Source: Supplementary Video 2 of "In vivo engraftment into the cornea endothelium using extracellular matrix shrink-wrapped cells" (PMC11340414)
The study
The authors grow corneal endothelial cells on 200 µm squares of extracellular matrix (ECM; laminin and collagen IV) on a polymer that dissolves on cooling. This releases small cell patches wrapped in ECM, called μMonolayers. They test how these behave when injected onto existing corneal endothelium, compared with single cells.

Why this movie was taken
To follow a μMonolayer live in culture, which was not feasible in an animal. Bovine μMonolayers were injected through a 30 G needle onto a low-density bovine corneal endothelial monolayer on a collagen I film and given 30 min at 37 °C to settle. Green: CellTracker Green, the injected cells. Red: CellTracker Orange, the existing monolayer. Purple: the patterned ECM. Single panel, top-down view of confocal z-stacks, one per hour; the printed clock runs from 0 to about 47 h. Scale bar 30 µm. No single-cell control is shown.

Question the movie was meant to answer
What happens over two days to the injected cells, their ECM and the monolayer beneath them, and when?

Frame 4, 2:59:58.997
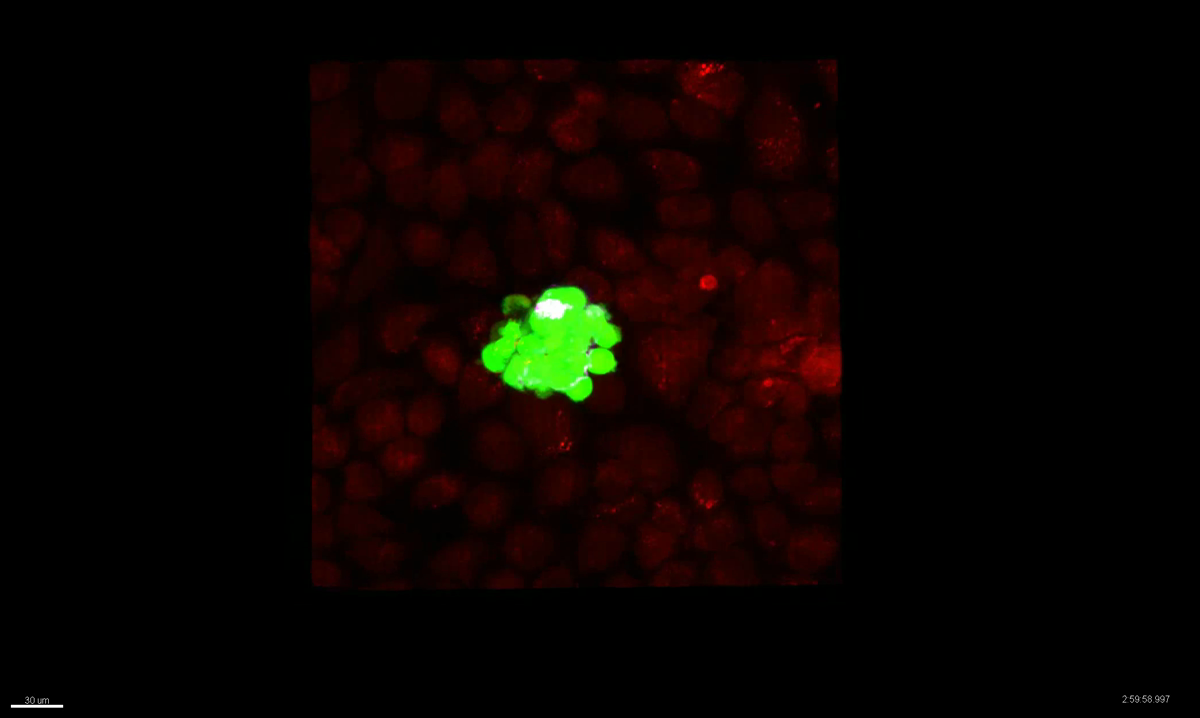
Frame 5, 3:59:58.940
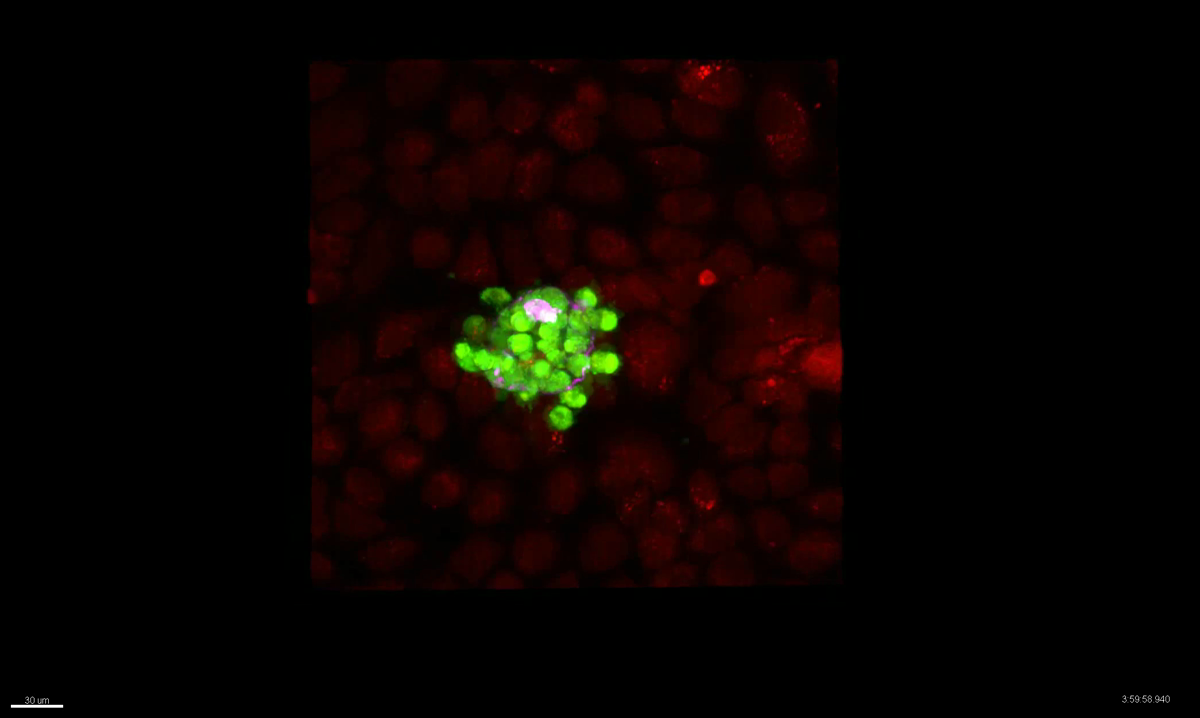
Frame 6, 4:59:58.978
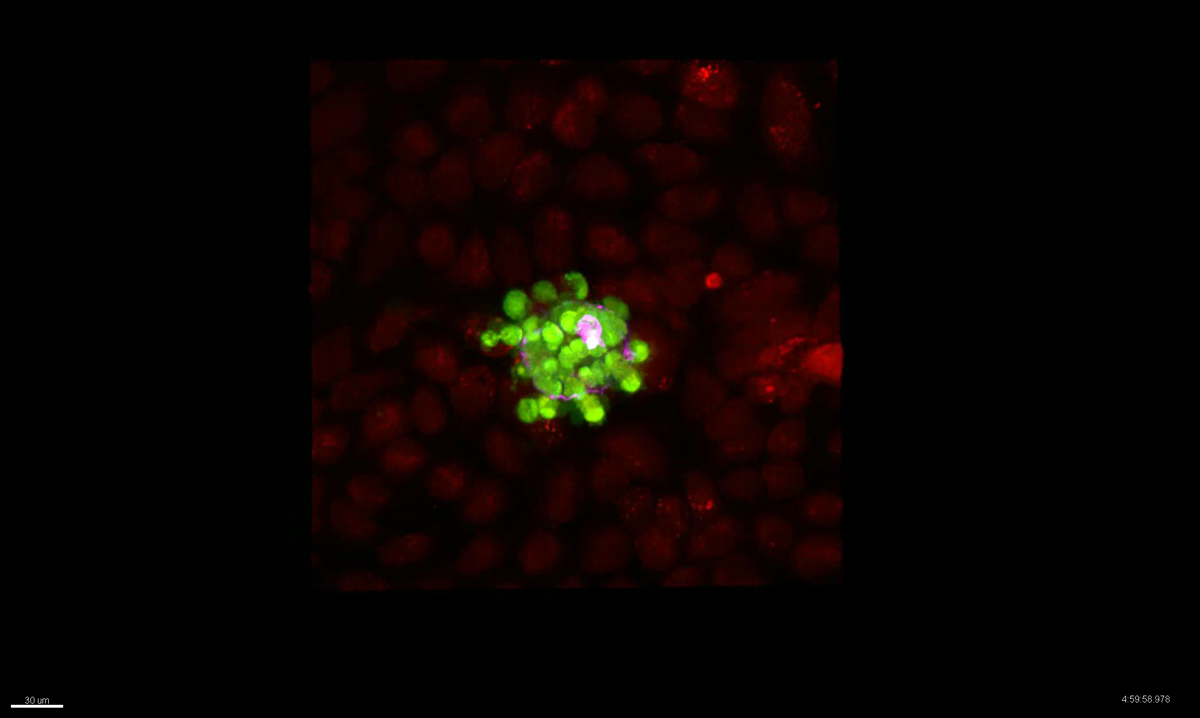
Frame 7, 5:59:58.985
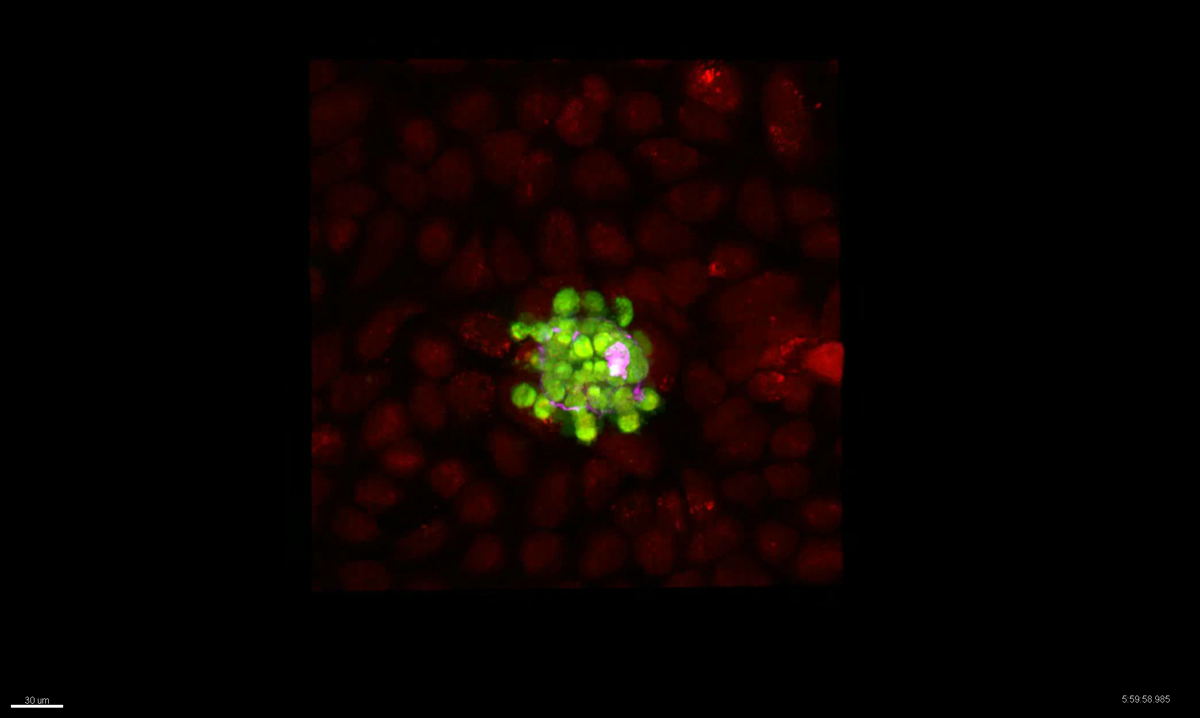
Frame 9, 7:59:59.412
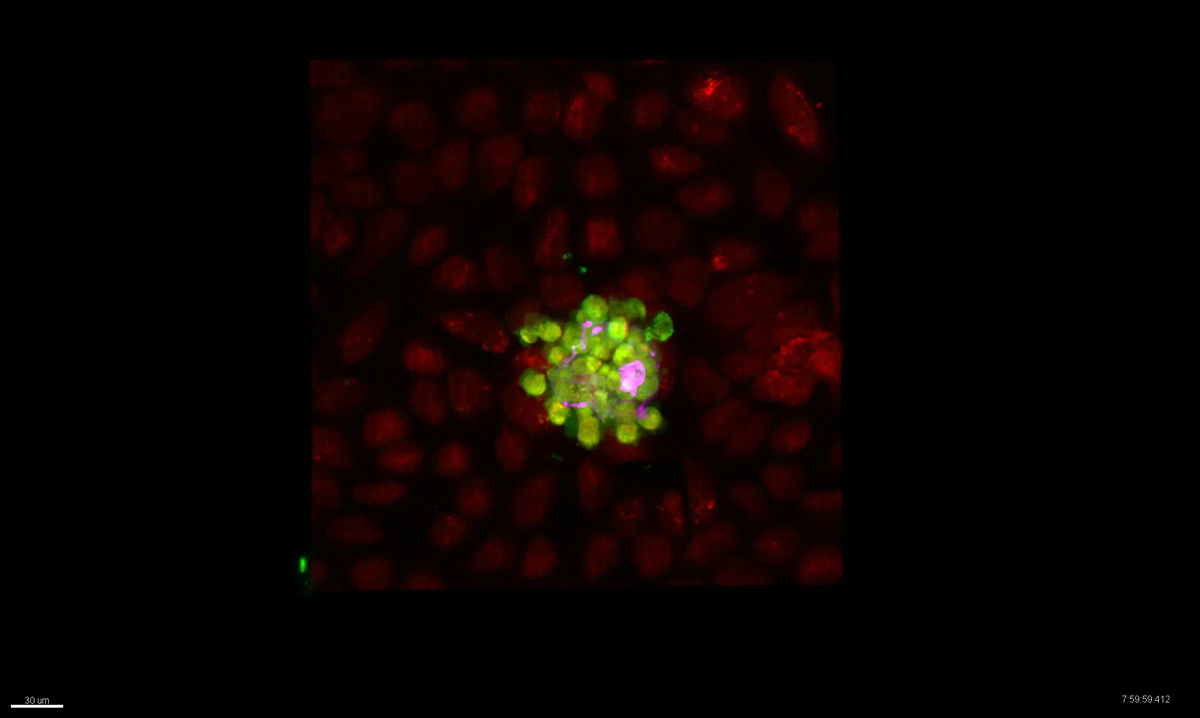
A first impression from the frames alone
The cluster rotates mostly in one sense over about a day, with a decaying rate. Seen: the mottled marginal cell starts at about 10-11 o'clock, passes 12 by frame 6, about 1 by frame 7 and about 2 by frame 9, and sits near 3-4 o'clock from about frame 28. The brightest ECM patch and the outer cells turn the same way. The steps add up to roughly 150° clockwise in the displayed view, with only small reversals around frames 9-13, and the rate falls from tens of degrees per hour to almost none. The notes treat the turns as separate episodes and leave medium nudges open. Random nudges should change sign; a persistent sense with smooth decay fits internally generated, perhaps chiral, collective traction, or a vortex in the cells beneath. Established: some cultured cell groups rotate persistently because of polarity alignment or actin chirality. Inference: the slowing would then report loss of motility or gain of anchorage. With one cluster the handedness could be chance, and steady flow in the dish could also bias it.

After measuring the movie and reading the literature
An injected cell patch turns before settling
In the one injected patch filmed, the cells turned together by about 135 degrees, mostly one way, in a fast early bout and a slow later one, and stopped after about a day, while neighbouring cells did not circulate with it.

The cause cannot be tested here: there is one patch, no inhibitor, no adhesion measure and no inert bead. What is seen is a movement.

The injected patch, expected to settle and flatten, turned first. Between frames 4 and 26, 17 of 22 hourly steps were clockwise as displayed, netting about 134°. The method recovers a known 17° turn and the field does not rotate. The first reader's smooth decay is not there. The patch swung about 90° between 4 and 7 h while sliding 33 µm, paused with small reversals, then crept at 3.7°/h from 12 to 25 h, clockwise in 11 of 13 steps, and stopped. Allowing for having chosen that window afterwards, the one-way slow turning has p = 0.03, moderate rather than strong.

Some measurements are weak or go the other way. Frames 1-4 are saturated. Frame 4 to 5 turned slightly backwards by the matrix fit, and the cell fit failed there. In frames 9-13 core and rim disagree.

Neighbouring residents did not circulate with the patch, though an imposed 2° turn is detected; those directly beneath cannot be seen. The bright matrix patch stayed at the base as it moved, so the base slipped over the residents instead of the patch tumbling.

I had thought that the fast bout was a swing about one fixed anchor. Refitting with parts of the cluster left out shows that it was not: the pivots lie off centre and inside the footprint, but shift 13 and then 17 µm between hours. What remains, as inference, is a weakly held cohesive patch pulled by its own cells over changing contacts until it is anchored. Plain uneven spreading explains nearly as much, steady medium flow is not excluded, and loss of motility would stop it just as anchorage would. Handedness means nothing in one patch.

The paper says that patches begin to attach by 3 h, then "flatten and move around"; no rotation was found in its text passages, Figs 3-5, supplement or captions. Fig. 5a skips both bouts. The turn adds that, for this patch, being attached at 3 h did not mean being still.

Nearest known are salivary microstructures that spin against laminin and collagen IV through beta1 integrin, and free epithelial colonies that turn as discs. What is left as new is the setting. Video 3 shows the same patch and Video 1 only release, so it does not yet repeat. The deciding test is many patches beside inert beads, with and without integrin block, scored for direction, pivot and stopping time.

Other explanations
1) By-product of uneven spreading and changing contacts, without self-sustained rotational polarity (about 33%): fits bout 1 and its shifting pivots; explains 11 of 13 one-way slow steps less well, but that evidence is only p=0.03 after correction. 
2) Steady medium flow or convection on a protruding, loosely held body (about 14%): not excluded, no beads or flow record. A single nudge is excluded, since bout 1 spans 3 intervals and bout 2 spans 13. 
3) Vortex in the resident layer (about 5%): neighbours do not circulate with it; 0.8-1.2°/h co-rotation in frames 17-21 lies within the scatter of control centres (SD 1.3-2.6°/h). Residents directly beneath are hidden, so a vortex confined there is untested. 
4) Imaging artefact (under 2%): synthetic controls pass, field does not rotate, side view agrees. 
5) Intrinsic chirality (about 1-3%): untested.

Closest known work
Nearest: PMC6843075 (opened, keyword passages). Human salivary stem/progenitor microstructures spin, in either sense, while depositing laminin/collagen IV; beta1-integrin knockdown cuts mean angular velocity by 84%. Same: cohesive group turning in contact with laminin/collagen IV. Differs: small spheres in hydrogel, self-made matrix, much faster (0.11 rev/h, about 40°/h, even when blocked). 
PMC9943890 (opened, keyword passages): free T84 epithelial colonies rotate as discs, either sense equally likely, slower as they grow. Differs: expanding colony, not a patch landing on other cells. 
PMC12110144 (opened for 'rotat'/'spin', no match): spheroids clearing a mesothelial layer. 
PMC4686989 (abstract opening only): model of coherent rotation under confinement. 
Left as new: the setting, i.e. one corneal endothelial patch turning on a living endothelium during engraftment, with a fast bout, a pause and a stop. Not found in 8 searches, which match titles and abstracts only.

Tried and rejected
Smooth decay: rejected, two bouts with a pause. One fixed off-centre anchor, kept in my first version: rejected, pivots shift 13-17 µm per hour, beyond refit spread. Green-only fit at 4->5 (-39°): spurious, replaced by ECM. p=0.0015 for bout 2: post hoc window, replaced by corrected p=0.03. Resident vortex: not found, with a working positive control. Tumbling: not supported. Second patch: clipped. Bright ECM patch as a rigid marker in frames 9-13: rejected.

